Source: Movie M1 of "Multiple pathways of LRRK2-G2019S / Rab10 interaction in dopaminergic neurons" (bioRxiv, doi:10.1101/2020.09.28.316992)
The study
The authors express the Parkinson's-related mutant kinase LRRK2-G2019S in dopaminergic neurons of adult male flies, raise or lower Rab10, and test movement, vision, sleep and memory. Movement is tested with the proboscis, the mouthpart a fly uses to reach for food.

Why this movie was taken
It is a sample recording of the optogenetic movement test in a control fly (Gr5a::ReachR/+; +/+), without LRRK2-G2019S. The channelrhodopsin ReachR is in the Gr5a sugar-sensitive neurons. Flies were fed retinal for a week in the dark, then restrained; one 7 ms flash of blue light is the stimulus. It is a single greyscale camera view through a microscope. The red line is the fly's outline, found by thresholding. Two cyan dots mark a fixed reference point and the lowest point of the proboscis, tracked automatically. The caption gives 6 ms per frame (the methods say 200 frames per second). The time of the flash and the spatial scale are not stated.

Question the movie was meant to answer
Does the proboscis move in response to the flash, and if so, when, how far and with what time course?

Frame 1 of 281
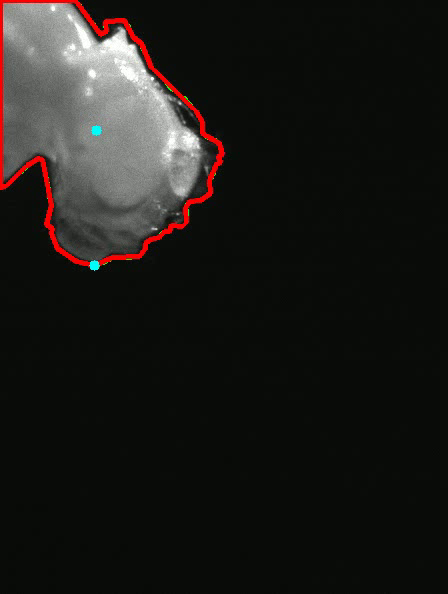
The fly is at rest with its proboscis folded up under the head. The head is in side view: the large smooth oval is probably the compound eye, the bright lobe at the front an antenna, and the notch behind the head the neck, with the thorax beyond. The lowest tracked point lies on the rounded underside just below the eye, and no rostrum, haustellum or labellum projects beneath it.

From other work, sugar excites Gr5a neurons in taste bristles, notably on the labellum. Their axons reach the subesophageal zone, where interneurons recruit motor neurons whose muscles swing out the rostrum and unfold the haustellum. Dopaminergic neurons tune this reflex, which is why it can report on LRRK2-G2019S; this control fly lacks the mutant kinase, so it should show the intact response.

Here light replaces sugar. ReachR, with dietary retinal as its chromophore, should open cation channels during the 7 ms flash, depolarise the Gr5a cells and start the reflex without food. Any movement then tests the whole chain from sensory spikes to muscle, though the movie shows only the mechanical output. The retracted posture gives the baseline; since the flash time is not stated, one frame cannot show whether the neurons have already been activated.

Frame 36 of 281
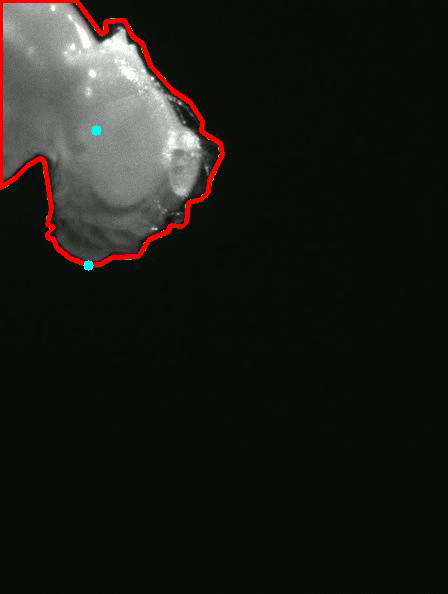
The proboscis stays folded for the whole interval, about 210 ms at 6 ms per frame (175 ms at 200 frames per second). Neither the rostrum nor the haustellum emerges, and the underside of the head keeps its depth below the eye. The lowest tracked point only wanders sideways along this nearly flat surface, which reflects outline detection rather than muscle action.

The head and antenna also hold still, so the fly is not visibly struggling against its restraint, and any later extension can be read against a stable head. The extensor motor neurons are probably not firing enough to lift the proboscis out of its resting fold, though weak, non-moving muscle activity would be invisible here.

The stillness fits a fly that has not yet been flashed, but also one whose Gr5a neurons have just fired while the signal is still passing through the brain to the muscles. The frames cannot separate these.

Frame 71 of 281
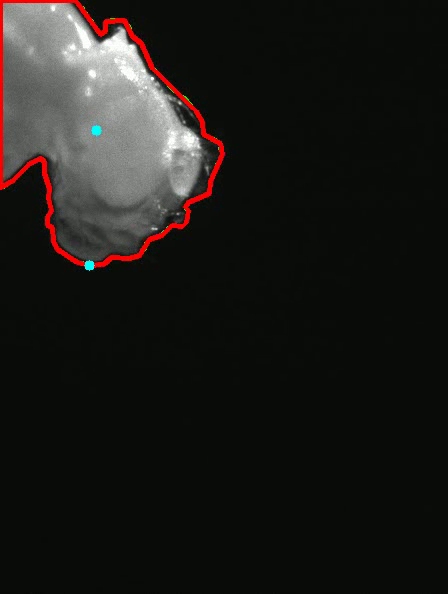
The proboscis is still held in its resting fold, now about 420 ms into the record at 6 ms per frame (350 ms at 200 frames per second). The rostrum has not swung out, and the head keeps its depth below the eye. The soft folds there vary only about as much as image noise, so they give no clear sign of muscles beginning to pull.

The fly makes no spontaneous extension during this time, so its feeding motor circuit is probably quiet, and a later large movement would stand out from this baseline. A flash near the start of the record now looks less likely, because the reflex would have to be slow or to have failed. A more recent flash remains possible, with the signal still travelling from the Gr5a neurons to the muscles.

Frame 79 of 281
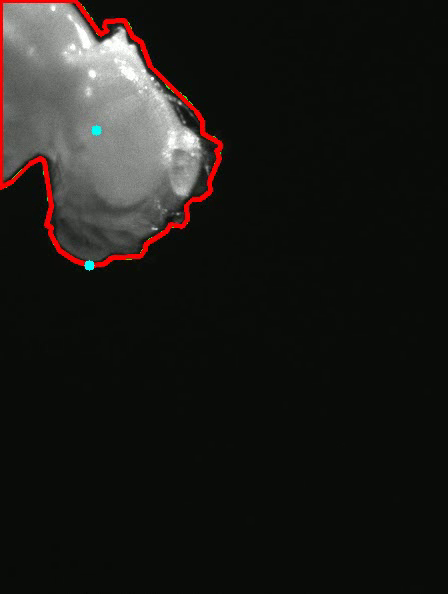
The proboscis stays in its resting fold through another 48 ms (40 ms at 200 frames per second), with no rostrum swinging out and the underside of the head at the same depth below the eye. The soft folds behind and below the eye also keep their places, so the cuticle shows no sign of being drawn by muscles; their small changes in sharpness come and go as they did throughout the rest period and reflect video compression.

If the flash has already come, the Gr5a signal has not yet produced enough muscle force to unfold the proboscis. Because the movie reports only mechanical output, sensory firing, synaptic relay in the subesophageal zone and early muscle tension without movement would all look like this same stillness. The resting baseline therefore extends to about 470 ms (390 ms at 200 frames per second).

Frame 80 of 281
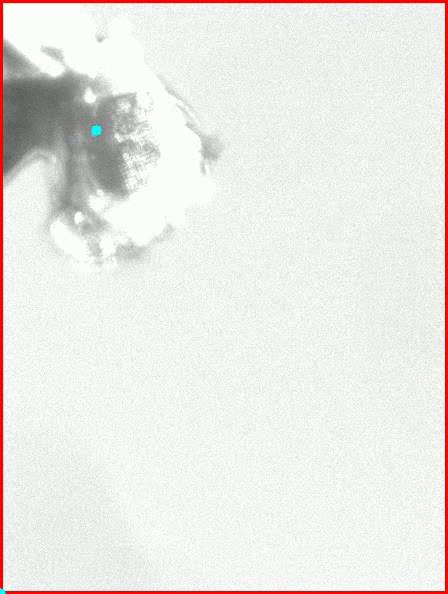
The Gr5a neurons are now very probably receiving their stimulus. The whole field floods with light within one frame, as a 7 ms flash should make it do, about 474 ms into the record (395 ms at 200 frames per second). The head and folded proboscis, still discernible through the glare, keep their resting position, and the lowest tracked point jumps away only because the outline detection fails.

ReachR channels probably open within milliseconds, letting cations depolarise the sugar neurons to spike threshold. That signal must still cross the subesophageal zone and reach the muscles, so a still proboscis is expected here. The flash also strikes the eye, so a visual startle could contribute to later movement; this fly alone cannot exclude that.

This corrects my earlier suggestion that the neurons might already have been activated: the preceding stillness was probably pre-stimulus baseline, and response latency can be counted from here.

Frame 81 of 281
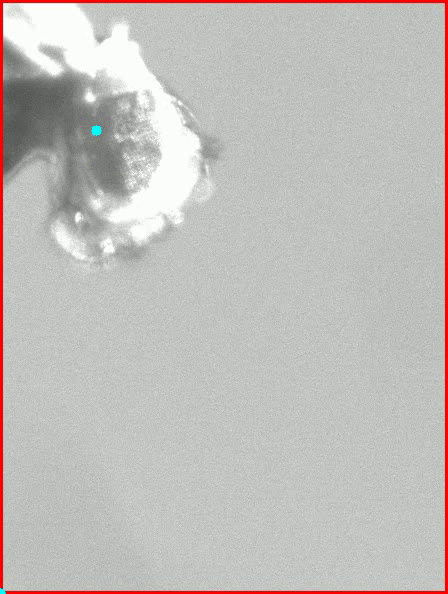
The Gr5a neurons are probably still receiving the last of their stimulus, while the proboscis remains folded one frame (5 to 6 ms) after the flood of light began. The light has dimmed but not gone, so it spans parts of two frames, as a 7 ms flash should; this strengthens the reading of it as the stimulus. With less glare, the mouthpart folds below the eye and the antenna can be made out again in their resting places, and no rostrum or haustellum projects. The tracked point is still invalid because the outline has failed.

The end of the light need not end the excitation. In other work ReachR channels close slowly, over tens to hundreds of milliseconds, so the sugar neurons could keep depolarising and spiking in the dark. The signal has probably had too little time to pass through the subesophageal zone, recruit motor neurons and build muscle force, so this stillness belongs to the response latency and does not indicate failure.

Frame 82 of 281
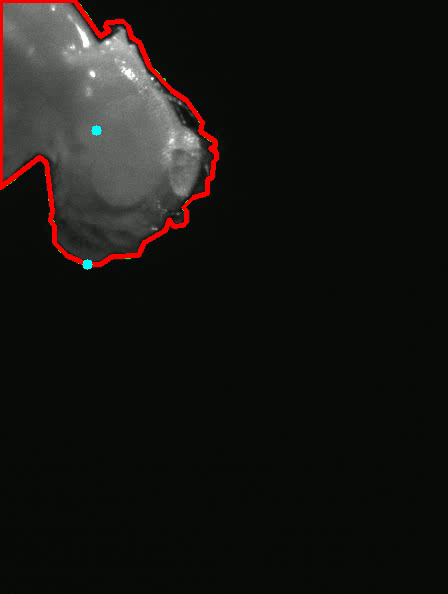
The proboscis is still folded as the light ends, 10 to 12 ms after the flash began, so the fly is in the silent latency between sensory excitation and movement. With the glare gone and the outline recovered, the lowest tracked point is back on the rounded underside below the eye, and neither rostrum nor haustellum projects. The head and antenna also hold their resting positions, so there is no sign yet of a general startle, though a slower one remains possible.

The illumination fits within two frames, as expected for a 7 ms flash, so any later extension would unfold after the light itself has gone. Slowly closing ReachR channels and activity already launched in the brain probably carry the drive forward. The Gr5a neurons may already be spiking, with synaptic relay, motor-neuron recruitment and muscle force still to come, but none of these steps is visible here.

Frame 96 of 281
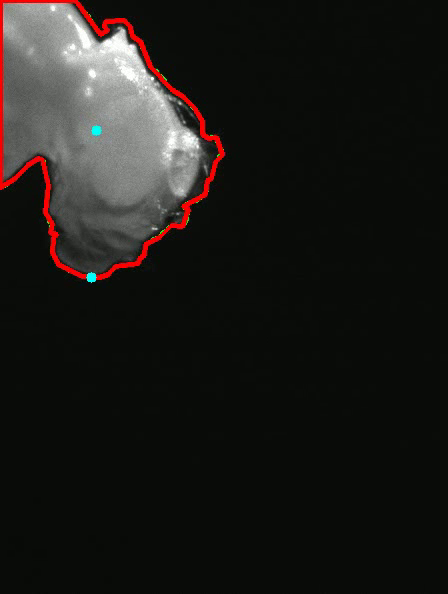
The fly has begun its proboscis extension: the rostrum is starting to push down from under the head while the haustellum and labellum remain folded. The underside below the eye keeps its resting depth until about 35 to 42 ms after the flash began. It first drops clearly at 40 to 48 ms and then descends steadily, so that by 80 to 96 ms it has dropped roughly a tenth of the eye's height, with the soft folds stretching downward. The image regained its normal brightness well before this descent, so a threshold shift is an unlikely cause.

The delay probably covers Gr5a spiking, relay through the subesophageal zone, motor-neuron recruitment and force build-up. In other work, motor neuron MN9 drives the rostrum protractor and lifts the rostrum first (PMC5315463), which would fit this slow opening phase, though the muscle itself is not visible.

The eye and antenna stay put, so the movement belongs to the mouthparts, favouring the feeding reflex over a general startle.

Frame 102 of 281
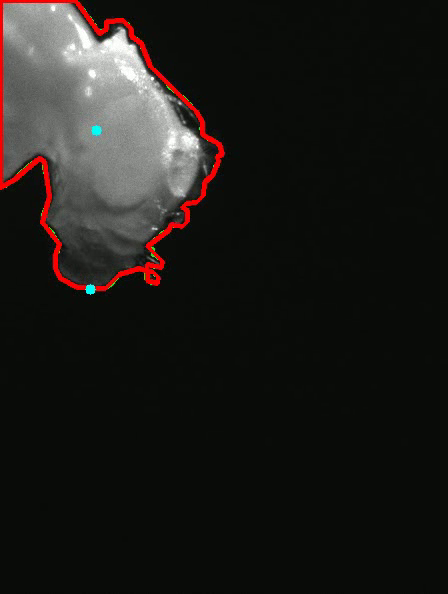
The fly continues its proboscis extension: the rostrum pushes the still-folded distal mouthparts farther below the head, lowering the tip by about another tenth of the eye's height in 30 to 36 ms. Most of this descent falls in the middle of the interval; on either side of it the tip keeps the slow, steady pace of the opening phase, reaching this position 110 to 132 ms after the flash began. This suggests a brief surge of protractor force, though a step in the thresholded outline may sharpen it.

A rounded, dim bulge now stands clear of the head, with an indentation behind it; it is probably the bent rostrum-haustellum joint. Fine bristle-like structures emerge at its front, probably on the labellum or maxillary palps. The haustellum has not straightened, so extension is incomplete and its extensor muscles are probably not yet moving it much.

The eye and antenna remain still, again pointing to feeding muscles and not a whole-head startle.

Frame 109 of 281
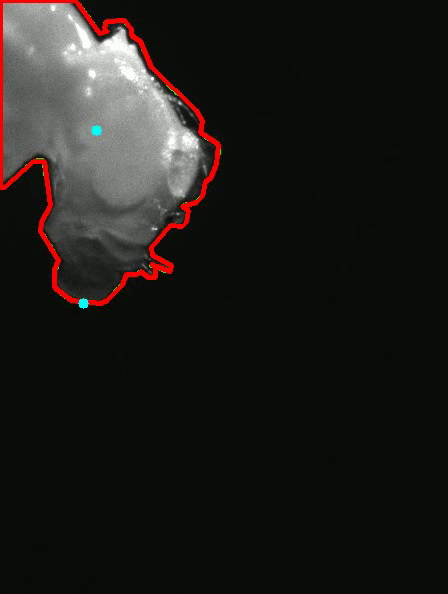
The fly keeps extending its proboscis, still mainly by rostrum protraction: the tip drops by about another eighth of the eye's height in 35 to 42 ms, reaching this position 145 to 174 ms after the flash began. Descent continues throughout, and is more than twice as fast in the second half.

The indentation behind the bulge, probably near the rostrum-haustellum joint, moves down about as far as the tip. The rostrum is therefore probably carrying the distal mouthparts down as a unit, while they also begin to emerge from their fold. The haustellum still has not swung straight and no labellum has opened.

Movement long after the 7 ms light has ended fits sustained motor drive, probably from slowly closing ReachR channels or persistent activity in the feeding circuit; slow muscle and cuticle mechanics could also contribute. The eye and antenna stay still, so the movement remains confined to the mouthparts.

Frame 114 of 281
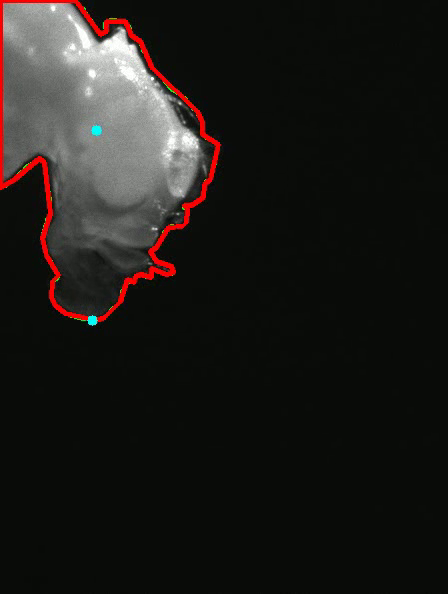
The fly is still extending its proboscis, with the rostrum carrying the folded distal mouthparts farther out. The tip drops by roughly a seventh of the eye's height in 25 to 30 ms, the fastest descent so far, reaching this position 170 to 204 ms after the flash began. Nearly half of this comes in one early frame-to-frame step, perhaps exaggerated by the thresholded outline, and slower, steady descent follows.

The rear indentation again descends about as far as the tip, strengthening the view that the rostrum moves these parts as a unit. The bristle-bearing front sinks only about a third as far, which suggests rotation about a hinge near the front of the head, where other work places the rostrum joint (PMC7316511). The bristles therefore probably belong to the palp or another part near that hinge, rather than the labellum. The soft folds below the eye are also drawn downward as the fly probably unfolds flexible cuticle.

Protractor drive probably still exceeds the elastic resistance. The haustellum has not clearly straightened and no labellum has opened, while the eye and antenna stay still.

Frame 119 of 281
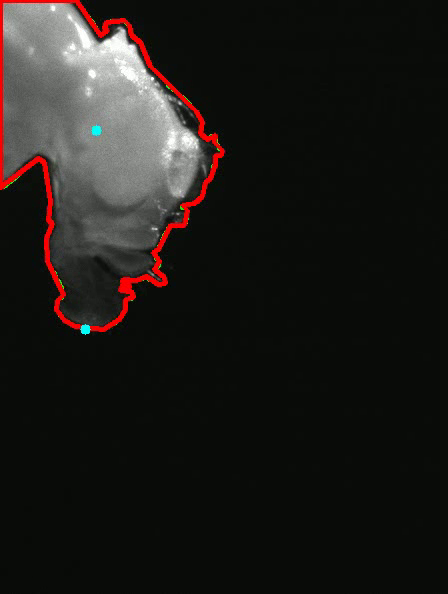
The fly keeps extending its proboscis, but more slowly: the tip drops about one fourteenth of the eye's height in 25 to 30 ms, little more than half the previous pace, reaching this position 195 to 234 ms after the flash began. Descent is steady, apart from a slightly larger first step, and has not reversed, so protractor force probably still exceeds the rising resistance of stretched cuticle, or drive is beginning to fade.

The rear indentation now descends about twice as far as the tip, and a second notch deepens in front, setting a rounded end apart behind a narrower waist. The parts therefore no longer move as one unit. The haustellum may be starting to turn on the rostrum, although this dim outline can jump with thresholding and no straightening is clear.

The bristles in front swing downward and backward with the lobe that bears them, supporting a maxillary palp carried on the rotating rostrum. The eye and antenna remain still.

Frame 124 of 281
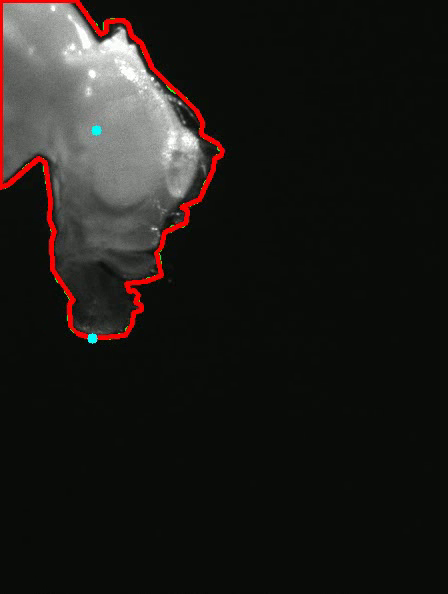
The fly now seems to be shifting from swinging out the rostrum to unfolding the haustellum. The rounded end beyond the narrow waist moves forward as well as down, its rear edge most of all, while the palp-bearing lobe on the rostrum shifts only slightly. A segment folded backward would travel this way as it turned forward on the rostrum, so the hint of hinging I noted earlier is now stronger, although the segment is still short and not straight.

The tip drops about a twelfth of the eye's height, reaching this position 220 to 264 ms after the flash began. Most of the descent comes in the second half, which weakens my suggestion that drive was fading. In other work, separate motor neurons extend the rostrum and haustellum; haustellum extensors are probably now being recruited, though rostrum rotation could add to the forward shift.

Fine bright specks at the tip may be labellar bristles coming into the light, but no labellar lobes have spread. The head stays still.

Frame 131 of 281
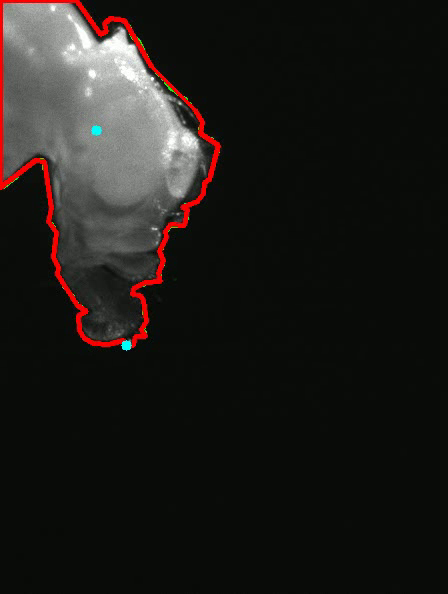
The fly's proboscis is still descending, but at about half its previous pace, while its distal part keeps turning forward. This points to a shift from rostrum protraction toward haustellum unfolding. The rear edge of the rounded end and the notch above it move forward and down by about a tenth of the eye's height each way, and the palp-bearing lobe sinks only slightly. Haustellum extensors are probably turning the segment on the rostrum: in other work, haustellum extension is an anterior rotation away from the rostrum, driven by muscle 4 (PMC7316511). The same work finds that the rostrum's protractor motor neuron also extends the haustellum, so residual rostrum drive may contribute.

The lowest tracked point drops about a sixteenth of the eye's height, reaching this position 255 to 306 ms after the flash began. Its sudden first-frame jump comes from a tiny projection at the front of the tip, perhaps a bristle, but the rounded end itself sinks gradually by nearly the same amount. Vertical reach alone still misses the rotation.

More bright specks appear across the rounded end, probably labellar bristles or surface turning into the light, so this end is probably the labellum. Its lobes have not visibly spread, and the head stays still.

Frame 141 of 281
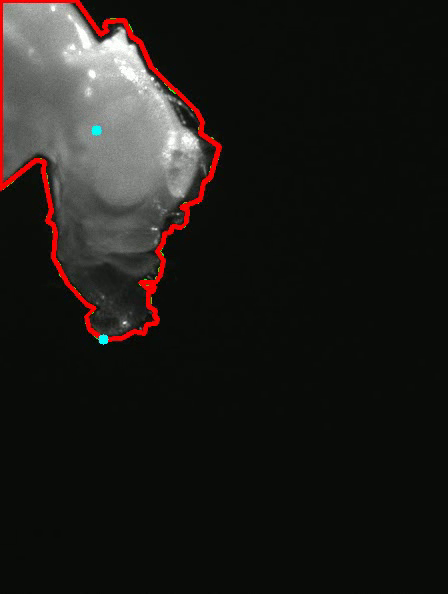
The fly finishes most of its haustellum's forward swing in the first part of this interval, while the rostrum holds its place and the tip begins to rise. The notch behind the rounded end moves forward by nearly a tenth of the eye's height in the first six frames, to about 285 to 342 ms after the flash began, and then almost stops; the palp-bearing lobe barely shifts and the gap between it and the labellum narrows. Haustellum extensors are therefore probably turning the segment against a rostrum held out by protractor tension until their drive levels off.

The lowest point rises by about a twentieth of the eye's height, reaching this position 305 to 366 ms after the flash began. A small part of that is the tracker leaving the projection at the front of the tip, but the rest is gradual. Early in the interval the rise accompanies forward rotation. It continues after the rotation slows, so it could also be the first sign of withdrawal, although the rostrum itself has not yet visibly lifted. Downward reach has passed a peak, at least for now.

The bright specks travel forward with the probable labellum, whose lobes have not clearly spread. The head stays still.

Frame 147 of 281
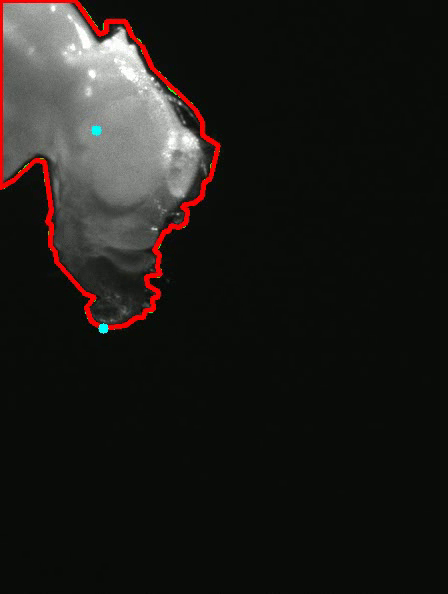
The fly now appears to be withdrawing its proboscis, mainly by lifting the rostrum back toward the head. The tip and the notch behind it rise almost equally, by about a tenth of the eye's height, while the notch stops moving forward. The palp-bearing lobe rises about a quarter as far and shifts slightly backward, so withdrawal reaches the base of the proboscis; it had sunk in much the same proportion late in the extension, as expected of a part near the rostrum's hinge. Haustellum rotation has largely paused, and this segment has not clearly refolded.

This position comes 335 to 402 ms after the flash began. The rise is slow at first, with nearly half in the last step, where tip, notch and palp lobe move together. That favours faster withdrawal, although a jump in the outline may add to it. Protractor drive is probably waning as ReachR channels close and circuit activity decays. Cuticle recoil or active retractor muscles could supply the return force.

The labellar lobes have not visibly spread, and the head stays still.

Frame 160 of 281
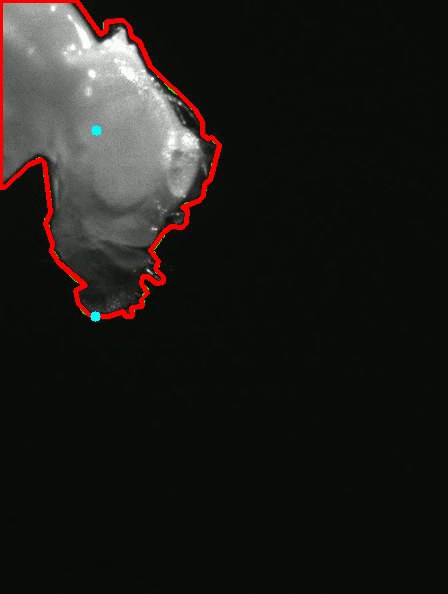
The fly withdraws its rostrum and refolds its haustellum together. The rounded end and the notch behind it first barely shift, then move steadily up and backward, reversing the earlier forward swing. The palp-bearing lobe also rises, by a third or more of the tip's rise. That is at least the proportion by which it sank during extension, so the rostrum is lifting in step with the tip. The backward shift of the notch is the part that rostrum withdrawal alone does not explain, because when the tip stood at this height during extension the notch lay much farther back. It points to added flexion at the rostrum-haustellum joint.

The tip rises by about a tenth of the eye's height in 65 to 78 ms, reaching this position 400 to 480 ms after the flash began. That is only about half the average pace of the previous interval, so the quick last step there probably did not start a sustained fast withdrawal. Protractor and haustellum extensor drive are probably both fading, letting elastic cuticle, or retractor and flexor muscles, return the two segments.

Bristles on the probable palp catch the light. The labellum has not visibly spread, and the head remains steady.

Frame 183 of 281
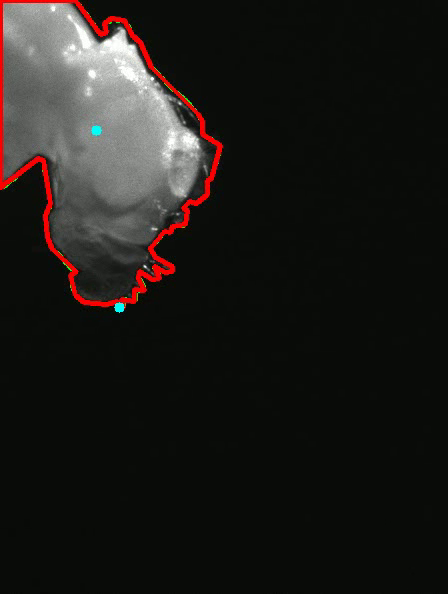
The fly is still withdrawing its proboscis, but slowly, with the rostrum still sinking back while the haustellum refolds. The notch behind the rounded end moves up and backward by about a tenth of the eye's height, while the palp-bearing lobe rises about a third as far, the same proportion by which it sank during extension. The rostrum therefore keeps pace with the tip, and the distal part folds back on it at the same time.

The rounded end rises by slightly less than a tenth of the eye's height in 115 to 138 ms, reaching this position 515 to 618 ms after the flash began. That is about half the previous pace, and the tracker's move to a small frontal projection understates it slightly. Roughly half the downward reach remains. Such a gradual return fits residual protractor drive fading against elastic cuticle, although weak retractor activity is also possible.

The labellar specks fade, probably as that surface turns out of the light. The labellum has not visibly spread, and the head stays still.

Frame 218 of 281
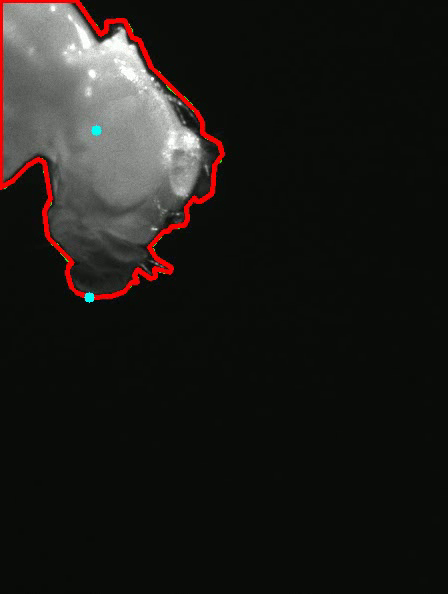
The fly is still withdrawing its proboscis, but the withdrawal has become a slow creep of rostrum and haustellum together. The notch behind the rounded end moves gradually up and backward by about a fifteenth of the eye's height. The probable palp and its bristles rise only slightly, but the tip rises little too, so the palp lobe keeps its usual share of about a third of the tip's movement. The rostrum has therefore slowed with the rest and has not stopped, while the distal part loses a little more of its forward swing.

The rounded end rises only about a twentieth of the eye's height in 175 to 210 ms, roughly a third of the previous pace, reaching this position 690 to 828 ms after the flash began. The tracked point overstates the rise because it leaves a frontal projection. About two fifths of the peak downward reach remains, so withdrawal takes far longer than extension. Residual protractor tone could slow the rostrum's return, but slow relaxation of muscle and cuticle would look the same.

No second extension begins, and the head stays still.

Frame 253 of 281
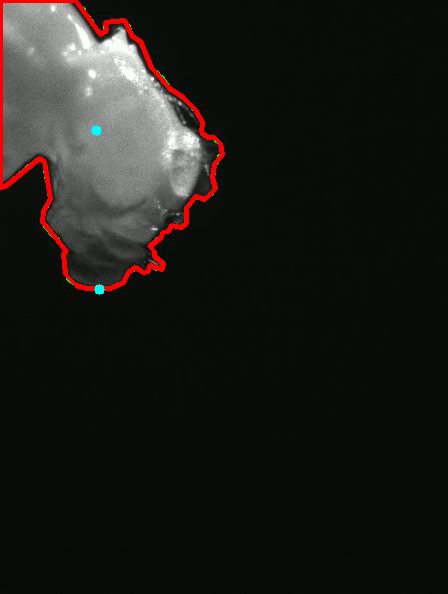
The fly goes on drawing back its rostrum and refolding its haustellum at a slow creep. The notch behind the rounded end moves up and backward by about a tenth of the eye's height. The probable palp lobe rises a quarter to two fifths as far as the tip, and it now lies close to where it lay when the tip stood at this height during extension. The rostrum is therefore returning in step with the tip and is not held out on its own. The distal part is still slightly farther forward than on the way out, so flexion at the rostrum-haustellum joint is not quite complete for this height. The palp bristles become less visible, probably through a change in lighting or angle.

The tip rises steadily by about a fifteenth of the eye's height in 175 to 210 ms, reaching this position 865 to 1038 ms after the flash began. The pace is no slower than in the previous interval, so the withdrawal has not stalled. Roughly three tenths of the peak downward reach remains. Weak residual drive fading against elastic cuticle would fit this smooth creep, as would gentle retractor and flexor activity.

With no second extension and a still head, one flash has so far produced one extension followed by prolonged, incomplete withdrawal.

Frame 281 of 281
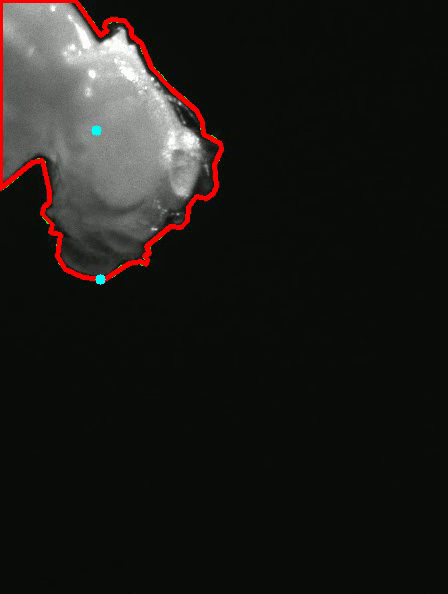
The fly is still withdrawing rostrum and haustellum together when the record ends, 1005 to 1206 ms after the flash began. The notch behind the rounded end moves up and backward by about a tenth of the eye's height, and the small frontal projection draws back under the head. The palp lobe rises too, by about half as far as the tip, so rostrum retraction is a larger share of the movement than before. The lobe now lies where it lay when the tip first passed this height on the way out, and the distal part has lost nearly all of its forward swing.

The tip rises by about a twelfth of the eye's height in 140 to 168 ms, somewhat faster than before, leaving roughly a fifth of the peak downward reach; the rostrum has about the same fraction of its own excursion left. Without a slowdown, fading motor tone alone explains this less easily; retractor muscles, which other work identifies for the rostrum (PMC7316511), may be helping elastic recoil.

Overall, this control fly answers one flash with one extension: it starts at about 40 to 48 ms, reaches roughly two thirds of an eye height by about 250 to 310 ms, then withdraws slowly. The haustellum never clearly straightens and the labellum never visibly spreads, so the response is probably partial; full retraction lies beyond the movie.

